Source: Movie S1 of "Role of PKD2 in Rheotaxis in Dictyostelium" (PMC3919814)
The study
The authors compare wild-type Dictyostelium discoideum amoebae with knockout strains lacking individual candidate calcium channels or other possible mechanosensing proteins, and test how the cells migrate with and without a fluid flow over them.

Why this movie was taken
It is the no-flow control for wild-type cells (DH1-10 strain). Cells were left to attach to a glass coverslip for 30 min in MES buffer with 1 mM calcium chloride, and mounted in a parallel-plate flow chamber; no flow passes through in this movie. Single panel, phase contrast, 10x objective, no fluorescent marker. The red lines are not explained in the caption; they are probably trajectories from the tracking software. Images every 15 s for 10 min according to the caption, but the file has only 30 frames, so the exact time span is unsure. Field 160 x 95 µm (about 0.65 µm per pixel); no clock or scale bar.

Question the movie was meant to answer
How do wild-type cells move when there is no flow, in what directions and how far?

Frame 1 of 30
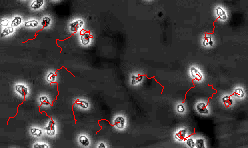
These are wild-type Dictyostelium amoebae crawling singly on glass. In this species, Arp2/3-driven actin polymerisation pushes out pseudopods and myosin II contracts the rear and retracts the tail. Grip comes without focal adhesions; at this early stage it depends on the membrane protein SibA and, more mildly, on talin (PMC4172474). Ras and PI3K activity can arise spontaneously at the cortex, so a cell can polarise without any external cue (PMC6432713). Fluid shear can bias that polarity, and other work implicates calcium in this response (PMC8415421). Here calcium is present but flow is absent, so the movie probes the intrinsic motility against which any flow-driven steering, and any defect in the mutants, can be judged.

At the start the cells are attached and mostly separate, with a few touching in small groups. Most are oval or irregular, roughly 10 µm long, and their long axes point different ways, so the population shows no obvious common polarity. One small, round cell may be poorly spread. Bright phase halos indicate thick bodies, but thin pseudopods are not resolved, so fronts and rears cannot be assigned yet. The tracks are already drawn; if they are whole trajectories, they forecast winding paths in varied directions, as expected of a persistent random walk, but the cells' actual movement has still to be seen.

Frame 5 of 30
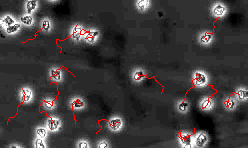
The amoebae are crawling without a shared direction, as expected if each cell sets its own polarity. Over these four intervals, roughly a minute, many shift by about 2 to 5 µm, or a few micrometres per minute. Some head in opposite directions, and touching neighbours rearrange: one pair turns from stacked to side by side. Contact does not visibly organise cells into streams.

Cells also change shape as they move. One elongated amoeba becomes broad and irregular as it shifts, while a nearby one narrows. This fits alternating pseudopod extension and myosin II-driven rear retraction, probably with new protrusions redirecting cells, although individual pseudopods remain unresolved.

Several cells begin near one end of a line and advance along it, supporting the view that the lines are whole trajectories. The small round cell I suspected was poorly spread has no track of its own; the line ending beside it starts at the elongated neighbour above. It nevertheless becomes irregular and moves about 2 µm, so it is attached and probably motile.

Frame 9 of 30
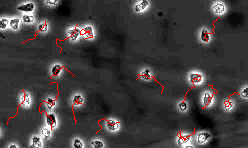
The amoebae keep moving by cycles of extension and shortening, each on its own heading. The central isolated cell shows this best: it stretches along its path, advances about 5 µm, then compacts and ends with a small knob on its flank, probably a new pseudopod. Actin-driven extension at the front followed by myosin II contraction of the rear would produce this sequence, though neither protein is visible. Near the edge, an untracked amoeba changes from compact to wedge-shaped, pointing a new way, so a cell can repolarise within about a minute.

Other cells shift about 2–3 µm in differing, sometimes opposite, directions, while one small rounded cell barely moves. That mixture argues against residual flow or stage drift carrying them. The edge cluster rearranges and loosens, whereas the tracked pair stays close, so any cell-cell adhesion seems weak or variable. Cell interiors darken and brighten, perhaps through changes in height, but phase contrast cannot separate that from optical effects here.

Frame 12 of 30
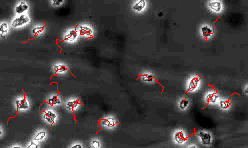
The amoebae keep steering individually, and the central cell now shows how a turn can fail. The knob on its flank, probably a pseudopod, is still out early in this interval but is then withdrawn, and the cell lengthens along its track axis instead. In Dictyostelium, competing pseudopods are common and the losers are retracted, but the signalling that decides this is invisible here.

Other cells shift about 2–4 µm with no common heading. In the lower-left group, two move down and left, while their middle neighbour moves up and right. The uppermost of these cells passes through a triangular shape, swings its long axis toward its path and advances about 2.5 µm, as much as many others, so it reorients while it travels.

Contacts both form and break. Two untracked amoebae in the edge cluster draw together until they share one elongated outline, probably close apposition rather than fusion, and two tracked cells on the right come into touch. Elsewhere, one pulls away from a tracked cell, opening a clear gap. This supports weak, transient adhesion between cells.

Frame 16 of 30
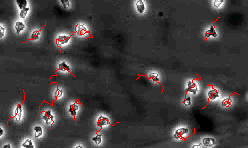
The amoebae turn by growing more than one protrusion and keeping only some of them. The leftmost tracked cell of the lower-left group shows this best: it becomes forked, loses its off-track arm, then lengthens along the remaining one and travels that way. Retraction of the losing pseudopod and traction through the winner would explain this, though the actin and myosin II are unlabelled. The isolated amoeba above the group pushes out a peak off its path, becomes triangular and compacts with little advance, apparently pausing at a bend. The central cell stretches past its own bend, rounds up, then shifts toward the new course, so rounding up may help reset polarity.

Its contacts do not hold a cell back: the tracked pair separates as one member crawls about 6 µm away. In the edge cluster, the shared outline resolves into two bodies and one leaves, confirming apposition rather than fusion. Headings still differ, with group neighbours moving in opposite directions.

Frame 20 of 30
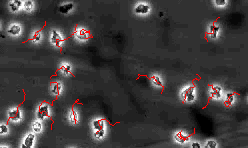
The amoebae keep moving independently, and two cells in the lower-left group show pseudopod selection in opposite directions. One loses its broad upper lobe, narrows into a spindle within a frame or two, travels about 5 µm down its track and then slows. Its neighbour crawls a similar distance up and left. Concentrated frontal actin assembly with myosin II retraction of the lobe probably underlies the spindle. The central cell stays compact through most of the interval, then elongates along its new course, which supports the idea that rounding up precedes repolarisation.

Encounters are frequent. The tracked cell beside the lower-left group converges with an untracked one until they are stacked together. On the other side, a tracked cell and its small lower neighbour draw into one compact outline; the boundary between them is no longer resolved, so close apposition or overlap is likelier than fusion, but the movie cannot yet decide. Meanwhile the earlier upper pair moves further apart, so contact still imposes no common direction.

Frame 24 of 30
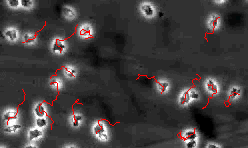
The amoebae travel by stretching and then pulling in the rear, and one upper-left tracked cell shows the order clearly: it lengthens along its path, shortens from behind, and ends as a broad body about 5 µm further on. Its tracked neighbour first forms a wedge, then its body follows the point. Frontal actin growth followed by myosin II contraction would explain both. The central cell keeps its new heading for another 5–6 µm and then broadens. Another amoeba rounds up and nearly stalls at a bend in its track, consistent with a pause before repolarising.

The compact outline I left undecided now resolves into two side-by-side bodies, so those cells were apposed, not fused. The right-hand tracked pair crawls apart, while new contacts form at the lower edge. The leftmost tracked cell meets an untracked one that crawls in beneath it. In the lower-left group, two untracked amoebae close up behind a tracked cell into a short file, but 30 minutes in buffer is probably too early for cAMP streaming, which in other work began about 7 h into starvation (PMC6592521), and headings elsewhere still differ.

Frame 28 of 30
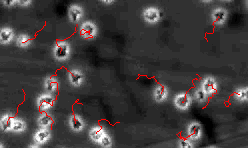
The amoebae keep making and breaking contacts without being steered by them, and the short file I noted has lost its leader. The tracked front cell swings its long axis and crawls about 6 µm up and right, opening a gap. The cell behind shifts about 4 µm, mostly sideways, so it falls behind rather than closing on the rear ahead. That gives no support to cAMP streaming, although one brief separation cannot exclude it.

On the right, the small untracked amoeba leaves its tracked partner and meets the tracked cell above, while the abandoned cell rounds up. Such rapid partner exchange suggests that traction readily overcomes adhesion. At the left edge, a neighbour crawls round its tracked partner without separating.

Pseudopod selection recurs in the lower of the two upper-left tracked cells: it becomes three-lobed, narrows to a downward wedge, then compacts about 4 µm further on, probably through myosin II-driven retraction. The central cell bends downward, while others travel up-right, rightward and leftward, so headings remain individual without flow.

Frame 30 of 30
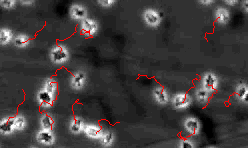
The amoebae keep repolarising individually to the end. The tracked member of the bottom pair stretches away from its untracked partner toward a nearly stationary tracked neighbour, making a row of three by the last frame. In the lower-left group, the broad middle cell draws upward against the cell above, opening a gap below it. Frontal protrusion with myosin II-driven rear retraction probably powers both moves. The central cell advances only 1–2 µm down its path.

Most cells now sit at their track ends or up to about 3 µm beyond, so the lines can be read as nearly whole trajectories. The 15 tracked cells finish roughly 8–26 µm from their starts, typically about 18 µm, while one upper cell has looped and ends only about 8–9 µm away. Seven net paths run downward, the rest upward, up-right or right, and together they almost cancel; so small a sample cannot exclude a weak bias. Wild-type cells are therefore motile without flow, holding a heading for a minute or more between turns, consistent with a persistent random walk.

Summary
These wild-type amoebae set and reset their own polarity: probably actin-driven protrusion at the front, myosin II-driven retraction behind and short-lived grip on the glass, none of it labelled here. The span is about 7 min at 15 s per frame, or 10 min if the caption's duration is right.

In the first minute (frames 1–5), cells moved a few micrometres on different headings. Around 2–4 min (frames 9–16), turning became visible. The central cell put out and withdrew a probable pseudopod, and a lower-left cell forked, kept one arm and followed it. Around 4–6 min (frames 16–24), cells stretched, shortened from the rear and advanced, and some rounded up at bends. Touching cells repeatedly parted, so apparent mergers were close apposition. In the last minute and a half (frames 24–30), a short file broke up and new rows formed, while headings stayed individual.

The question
Without flow, wild-type cells crawl actively in many directions. Of 15 tracked cells, seven finish downward and eight upward or rightward. They end about 8–26 µm from their starts (median about 18 µm); one upper cell loops back to within about 8–9 µm (frames 1 and 30). Frames 9, 16 and 24 confirm that cells follow the drawn lines, often in opposite directions. At 15 s per frame, nine well-separated tracks fit a persistent random walk of about 4 µm/min that holds a heading for roughly 2 min (range 1–4 min), so paths are fairly straight between turns.

The movie answers clearly that cells move, roughly how far, and that no strong common direction exists: net directions nearly cancel, and the mean step over all cells is zero within error. The same measurement finds a clear leftward, with-flow shift of about 0.4 µm per frame in the paper's wild-type flow movie. A weak bias is only partly excluded, because the sample is small, cells touch and timing is uncertain. The movie cannot show calcium's role or the response to flow.

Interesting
1. Some cells compact before turning: the central cell around frames 15–20, another at a bend by frame 24. Across eight cells, rounder shapes went with larger turns (median 42° against 24°), but this trend was not significant. Rounding up may clear the old front so that a new one can win. Low to moderate confidence in the pattern, low in the cause. Test: image LimE-GFP and GFP–myosin II, and align shape with turning angle over many cells.

2. Losing pseudopods are withdrawn while another front persists (frames 9–20). In starved cells, Y-shaped splits in which one arm retracts are a known minority event (PMC2668753). This could reflect competition for actin regulators or inhibition by the winning front. High confidence in the retraction, low in the mechanism. Test: image Ras and PIP3 reporters at higher magnification, with PI3K or Arp2/3 inhibition.

3. Touching cells keep exchanging partners, and the number of close pairs fluctuates without a clear trend, peaking in the single last frame. Contact may be mere chance at this density, with adhesion too weak to resist traction, or there may be mild early attraction. Moderate confidence in the exchange, low in the cause. Test: time contacts in many fields against simulated random walkers, with varied density and adhesion mutants.

